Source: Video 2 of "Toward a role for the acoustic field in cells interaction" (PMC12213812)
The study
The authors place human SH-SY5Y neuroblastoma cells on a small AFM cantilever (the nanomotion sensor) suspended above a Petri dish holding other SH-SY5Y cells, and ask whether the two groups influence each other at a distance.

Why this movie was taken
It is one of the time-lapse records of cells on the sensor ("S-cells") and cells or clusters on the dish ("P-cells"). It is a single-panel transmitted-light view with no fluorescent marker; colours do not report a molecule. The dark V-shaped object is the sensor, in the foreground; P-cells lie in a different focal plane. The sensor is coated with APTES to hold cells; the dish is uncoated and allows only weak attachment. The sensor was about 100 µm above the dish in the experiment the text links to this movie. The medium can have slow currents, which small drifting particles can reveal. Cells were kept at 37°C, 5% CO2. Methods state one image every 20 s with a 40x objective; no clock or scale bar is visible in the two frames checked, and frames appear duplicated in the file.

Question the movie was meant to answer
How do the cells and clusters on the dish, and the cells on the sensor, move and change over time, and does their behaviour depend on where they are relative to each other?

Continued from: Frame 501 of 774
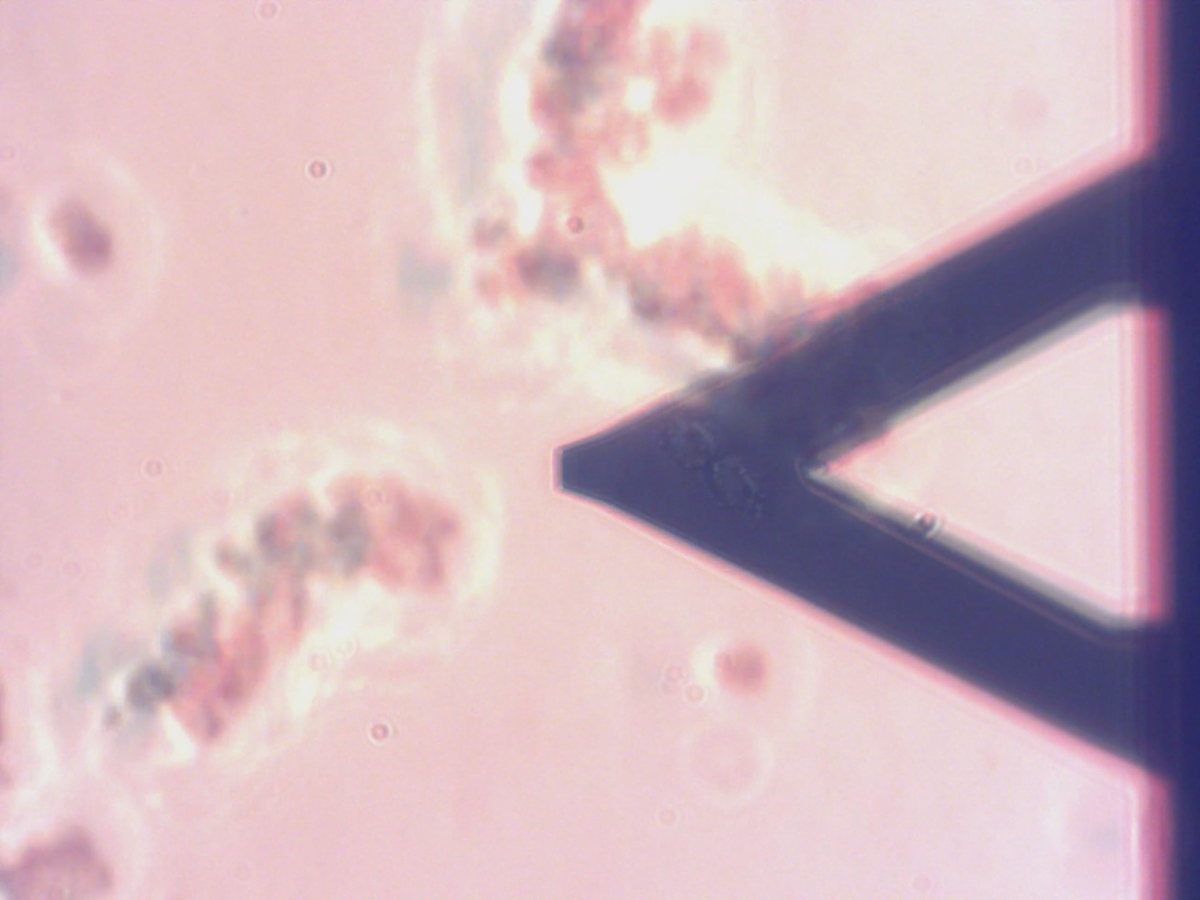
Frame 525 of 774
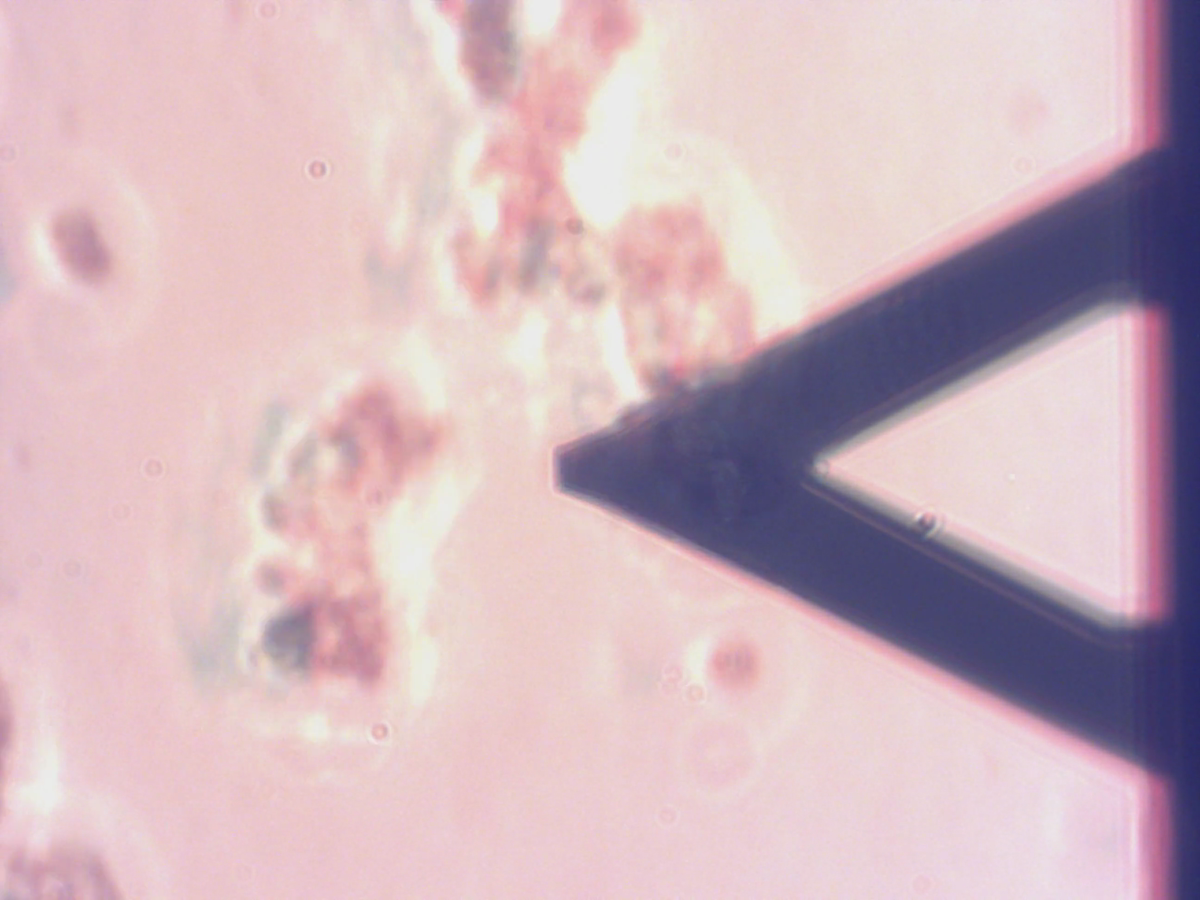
The P-cell band ahead of the sensor tip swings upright as one linked tissue. Its outer limb first folds in gradually, then within about 80 s at the stated interval it sweeps toward the sensor while the other end lifts and draws back, leaving a C-shaped mass nearer the upper column. Slow creep followed by a sudden pivot suggests that a few weak attachments to the plastic gave way. Flow or stored tension could supply the force, but crawling is too slow, and cell–cell contacts again hold.

Beside the upper arm, the column's lower limb swings from baseward to tipward, briefly reverses, then returns. It turns in the opposite sense to the band while single P-cells barely move, so local swirling flow is possible but a uniform current is not.

The projection at the inner fork vanishes as this limb withdraws and returns for an instant when it reverses, which strongly supports P-cells beneath the arm. The S-cell outlines sharpen while the projection is present and fade when it goes, so light altered by the P-cells beneath probably causes the fading, and I infer no S-cell response.

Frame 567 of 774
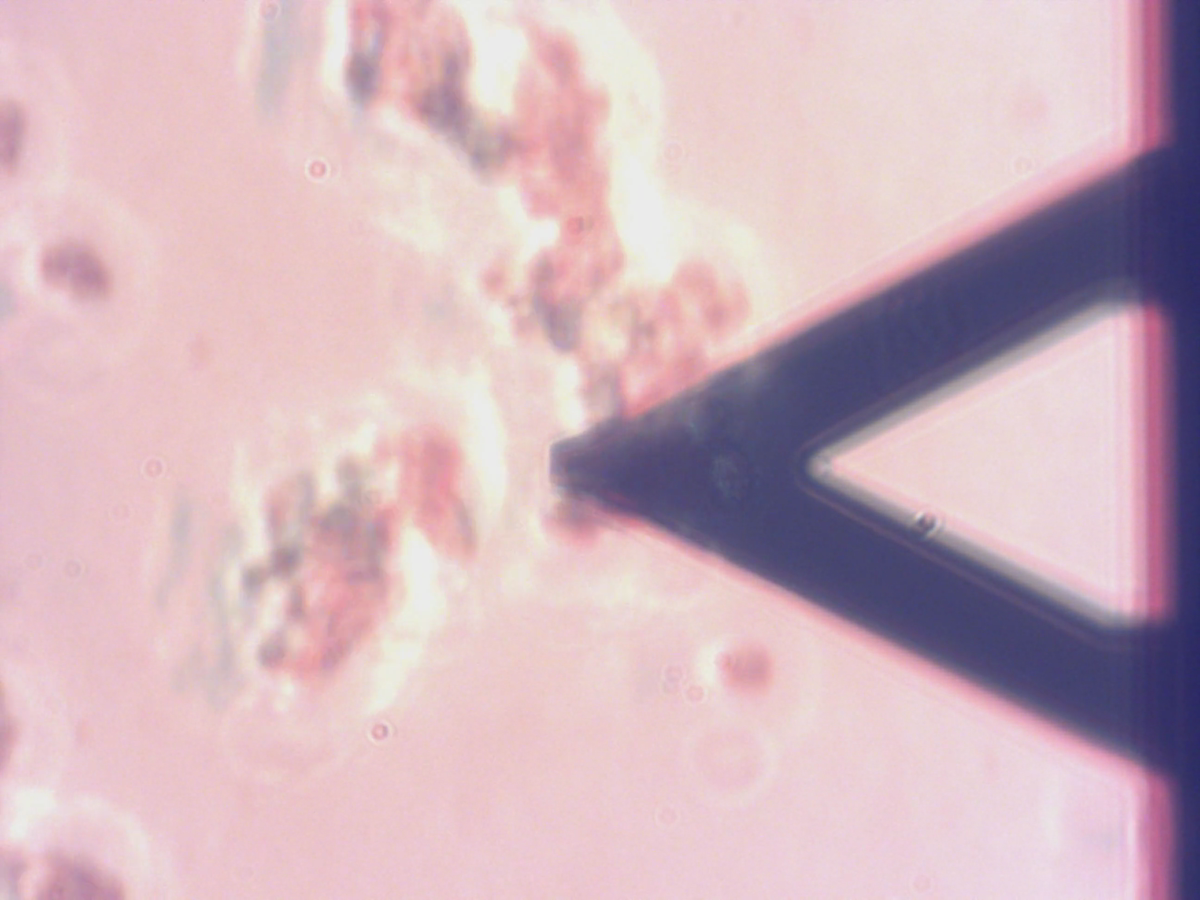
The P-cell band ahead of the sensor tip folds into a shorter, thicker mass without losing its cell contacts. It holds its C shape with only small flexing for most of the interval. Then, over about 5 minutes at the stated interval, it tilts, its upper lobe reaches toward the tip, and that lobe hooks downward. This second hold-then-pivot fits intermittent release of weak attachments under tension or local flow.

The upper P-cell column feeds toward the sensor as more of its aggregate enters behind it. Its limb slides tipward along the arm, and cells appear, recede and reappear on the other side of the tip, probably one P-cell mass extending beneath it. The column's late shift coincides with the band's fold, so a shared local disturbance is now more plausible than before, although nearby single cells barely move.

The two P-cell masses remain separate. The S-cell outline sharpens slightly but stays in place, so passage of P-cells beneath it elicits no clear response.

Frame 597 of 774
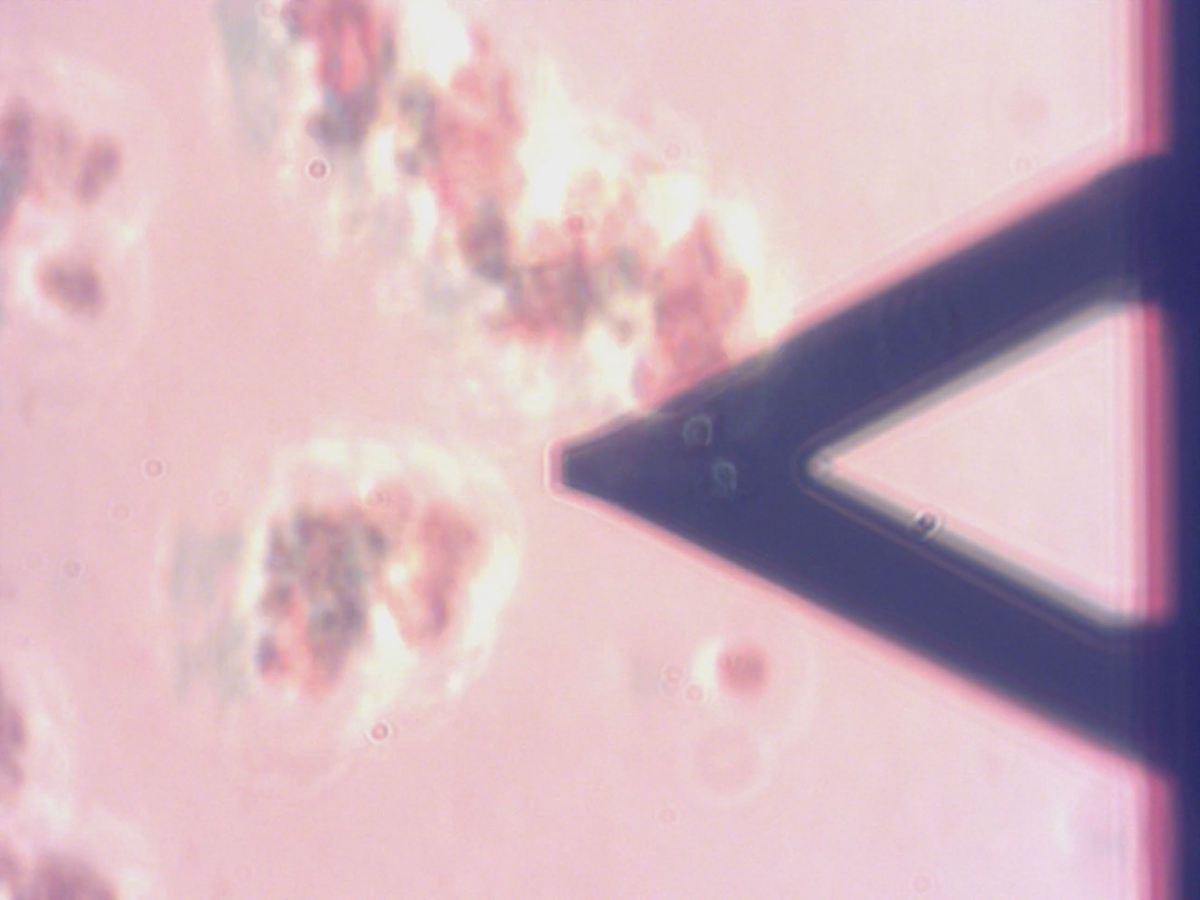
The upper P-cell column withdraws from beneath the sensor tip and tilts along the arm, so its earlier feeding toward the sensor was reversible. The cells beyond the tip first bulge out, then shrink back over several minutes at the stated interval, until the tip is clear. As this lower limb shifts baseward, the column's upper part swings away from the sensor, a pivot that contraction alone would not produce. A cleft opens between its end lobes, yet cell–cell contacts still link them.

The separate P-cell band drops its sensor-facing lobe quickly, within about 100 s, then slowly draws in its other limb to form a compact horseshoe. Weak attachments probably released first, with actomyosin tension or flow folding the tissue afterward.

Another cluster enters at the far edge beside a nearly stationary single cell. On the sensor, a second rounded S-cell outline sharpens beside the first; changed light from the P-cells beneath could explain this, so no response is shown.

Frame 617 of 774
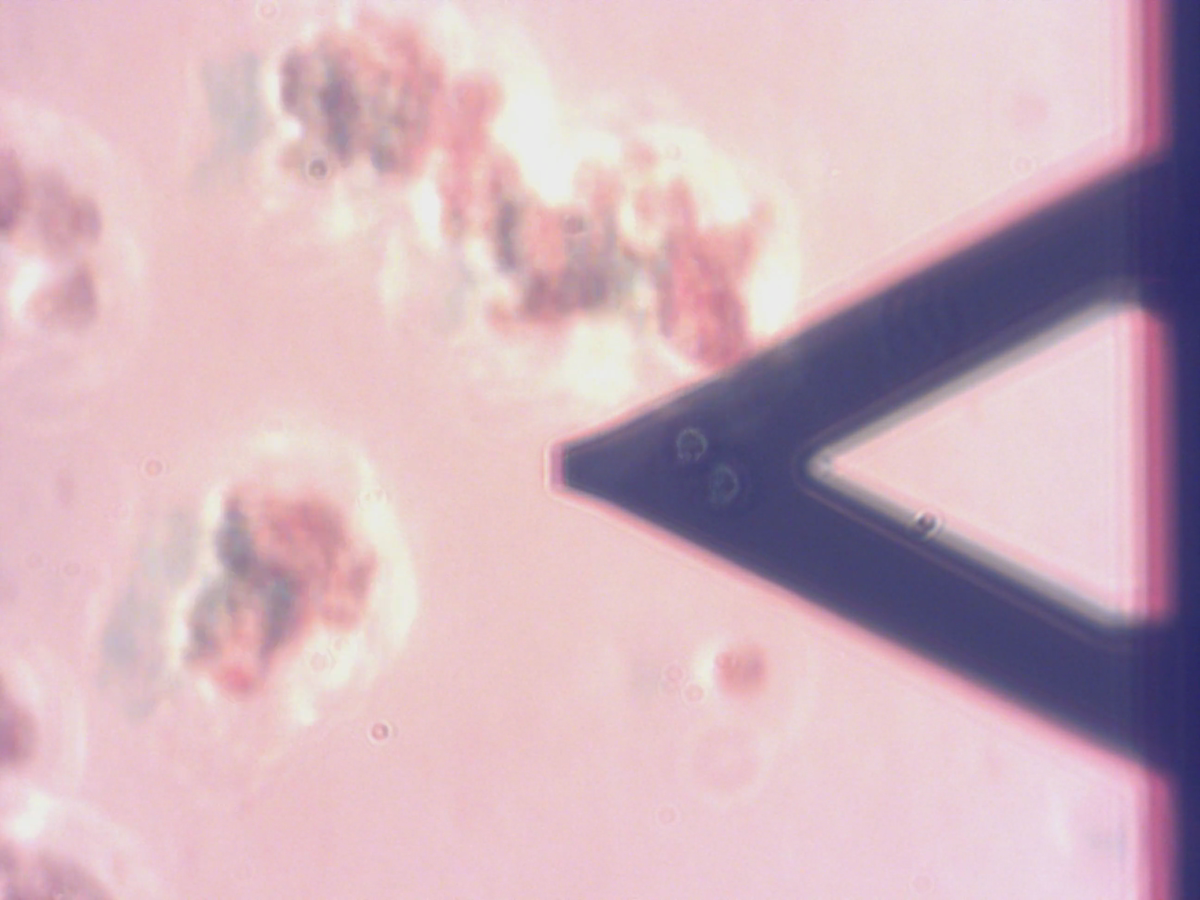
The P-cell band ahead of the sensor tip completes its fold: within about the first minute at the stated interval, its limbs meet and the horseshoe's cleft closes into a compact mass. New cell–cell contacts could be sealing the gap, although overlap in projection could look the same. The mass then creeps away from the sensor and, over the last minute or so, steps farther away and tilts, so there is still no sustained attraction to the tip.

The upper column stays linked while rocking. Its far end swings into view, out, then back in during that same last minute, while its lower limb pulls clear of the arm. A cluster at the far edge also closes on the neighbouring lone cell.

These late shifts share a rough direction, strengthening the case for a local current, with the firmly placed single P-cell near the sensor probably resisting it. The paired S-cell outlines shift slightly at the same time, but flow could move both populations, so this does not demonstrate signalling.

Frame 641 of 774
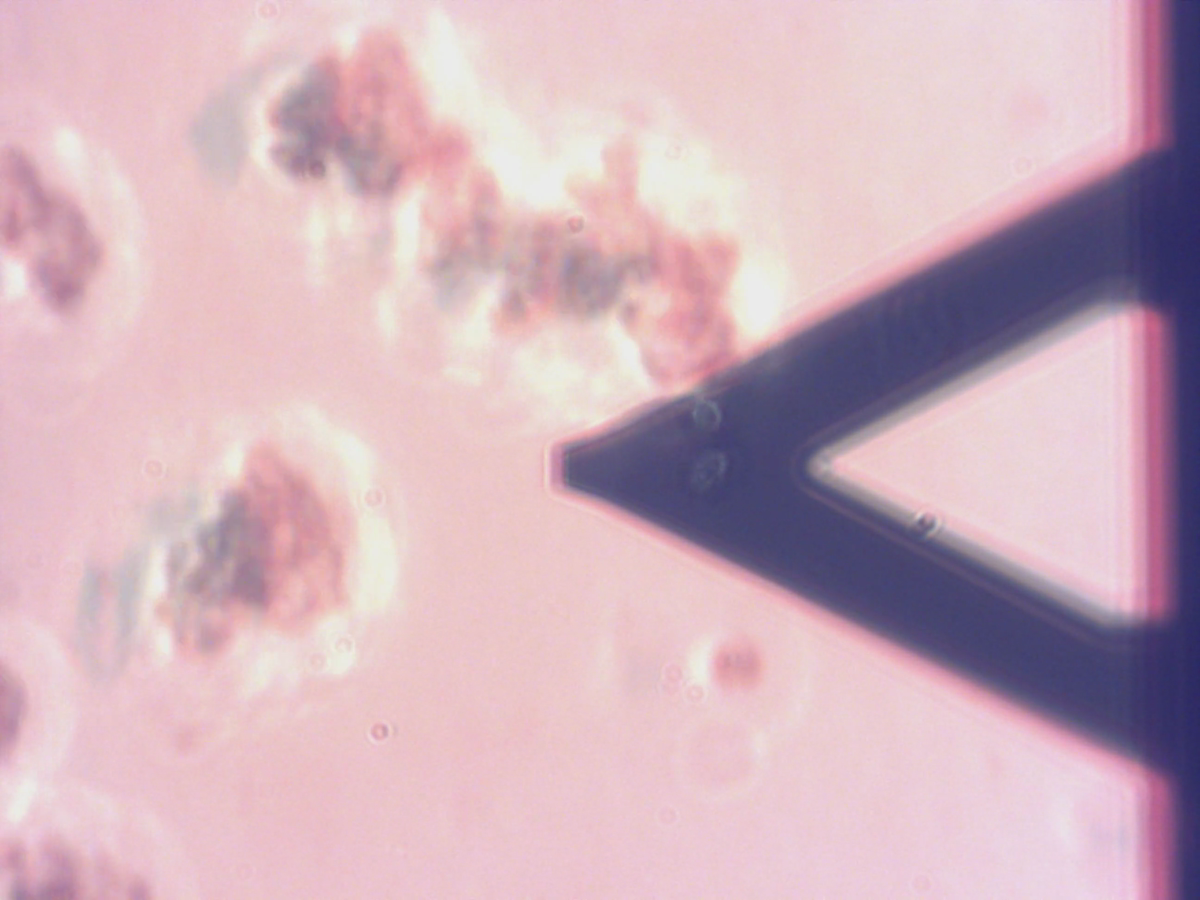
The paired S-cells reorient on the sensor after holding still for the first half of the interval. Within about 3 minutes at the stated interval, the cell nearer the upper arm moves roughly one apparent cell diameter toward that edge, and its partner swings in behind. Their spacing barely changes, suggesting a linked pair that pivots, and this is fast for crawling, so rolling or partly released APTES attachments seem likelier. The shift is toward the P-cell column, but the compact P-cell mass ahead of the tip moves similarly at that time, so shared flow could explain both.

That mass briefly pushes out a lobe away from the sensor, then draws it back while tilting upright. Its fold stays largely closed, supporting sealing by new cell–cell contacts rather than mere overlap. It does not keep retreating from the tip.

The upper column kinks but stays joined, and its lower limb slides slightly tipward. The lone P-cell near the sensor hardly moves. Attraction between the populations remains unproven.

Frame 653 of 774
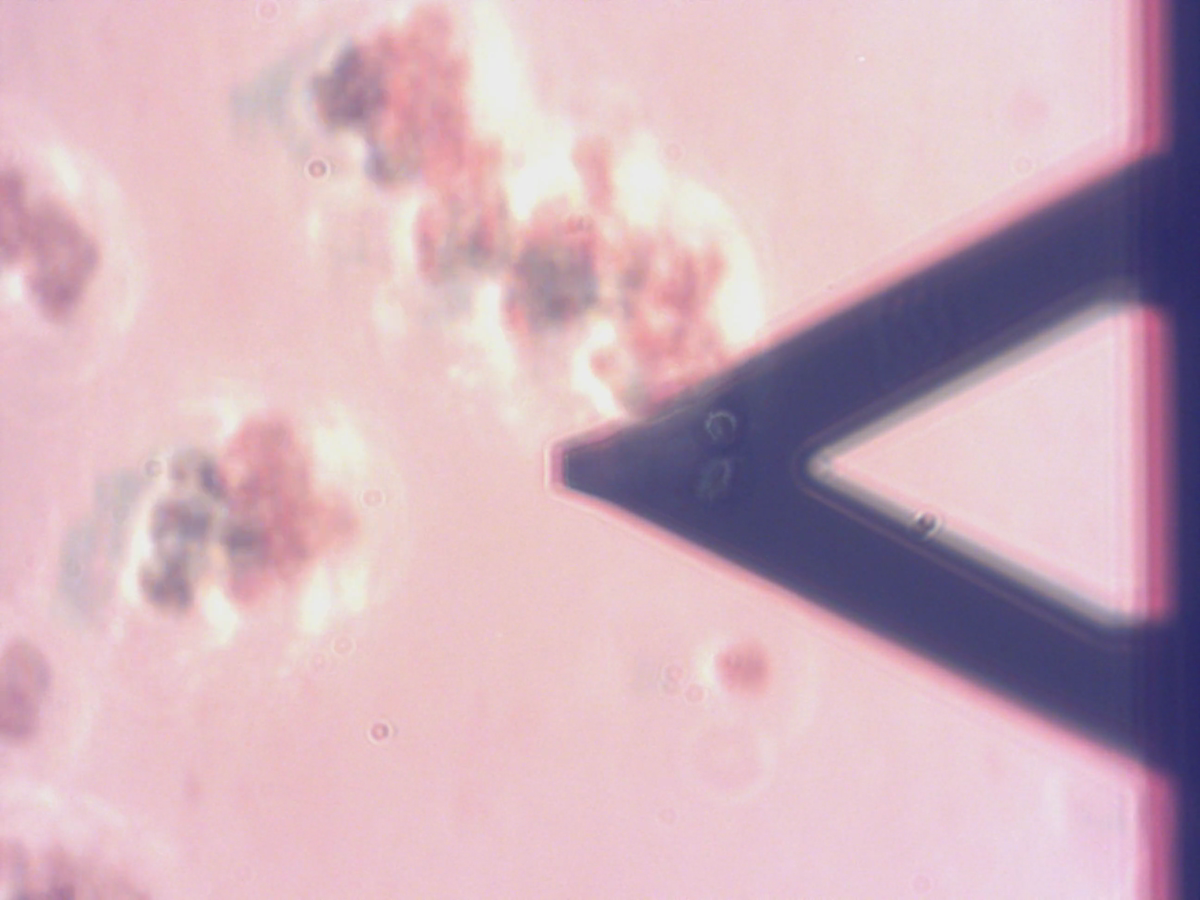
The P-cell column beside the upper arm swings steeper as one linked tissue. Its far end moves up and baseward while its lower limb slides tipward, mostly in the first 2 minutes at the stated interval, and then it largely holds. Opposite movements at its two ends fit pivoting about weak attachments, with flow or uneven actomyosin tension supplying the force. The narrow waist between its lobes flexes without breaking, so cell–cell contacts again carry the load.

Ahead of the tip, the compact mass draws in its lower end and late on pushes out a short lobe toward the sensor, while its outer cells shift away. This is reshaping rather than net approach. A lone cell drifts in from the far edge, while the single P-cell below the sensor hardly moves.

The paired S-cells stay together but edge slightly back from the upper arm's border toward the fork, opposite to the adjacent P-cell limb. Their previous shift toward the column was therefore not sustained, weakening both simple attraction and one shared uniform flow.

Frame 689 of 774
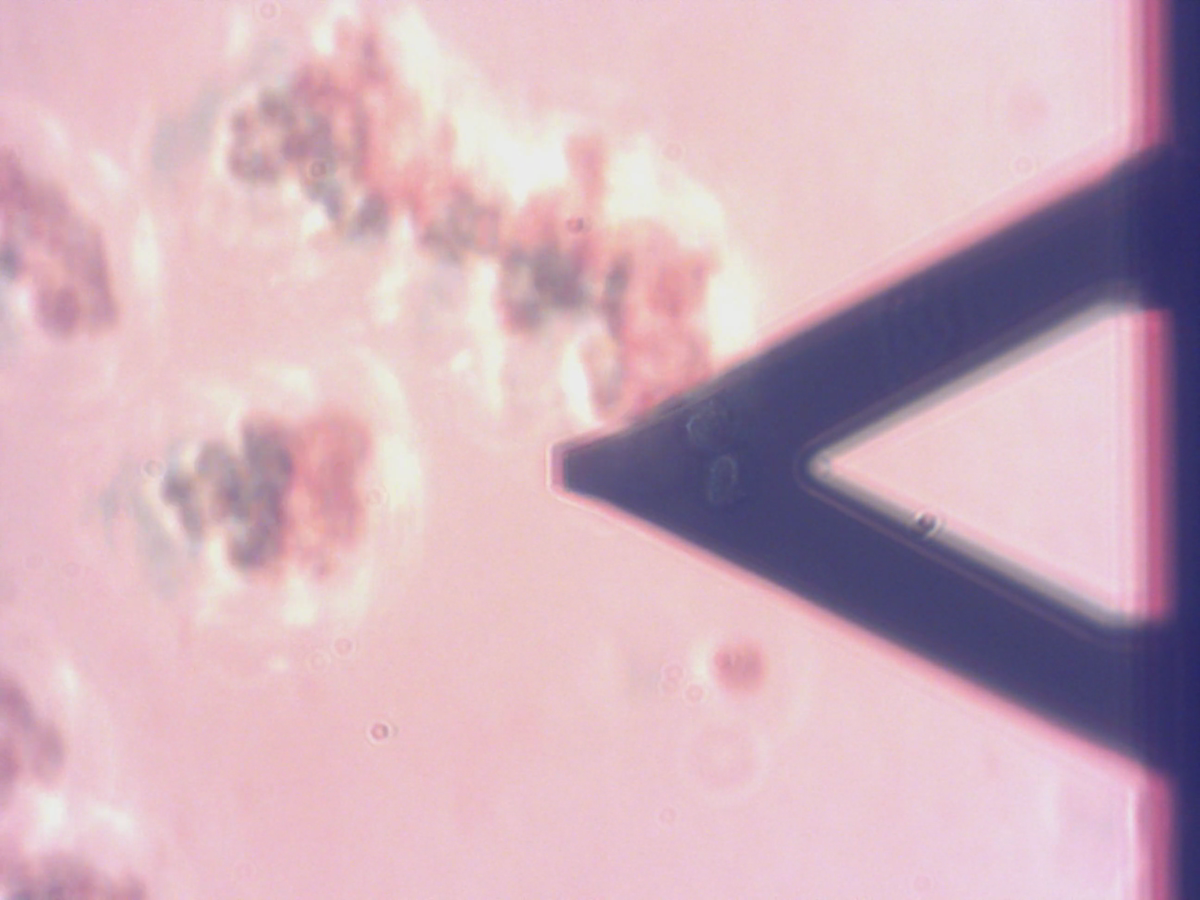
The upper P-cell column reverses its last swing. Its far end folds down and away from the base while its lower end hardly leaves the arm, so the tissue hinges there and lies shallower. Most of this comes within about 4 minutes at the stated interval, then slows. The earlier steepening was therefore one stroke of a rocking motion, and the waist now straightens into a continuous chain whose cell–cell contacts still hold.

Ahead of the tip, the P-cell mass draws in its pointed lobe and lower end and rounds up, consistent with cortical actomyosin tension. It stays roughly in place, then steps toward the tip in the last 2 minutes. Cells at the far edge, which had slipped out of view, re-enter then as a larger group, making a local current at least as likely as attraction.

The paired S-cells stay adjacent, but the upper one shifts slightly tipward and fades, tilting the pair. P-cells beneath could alter its contrast, and the single P-cell barely moves, so no coupling is shown.

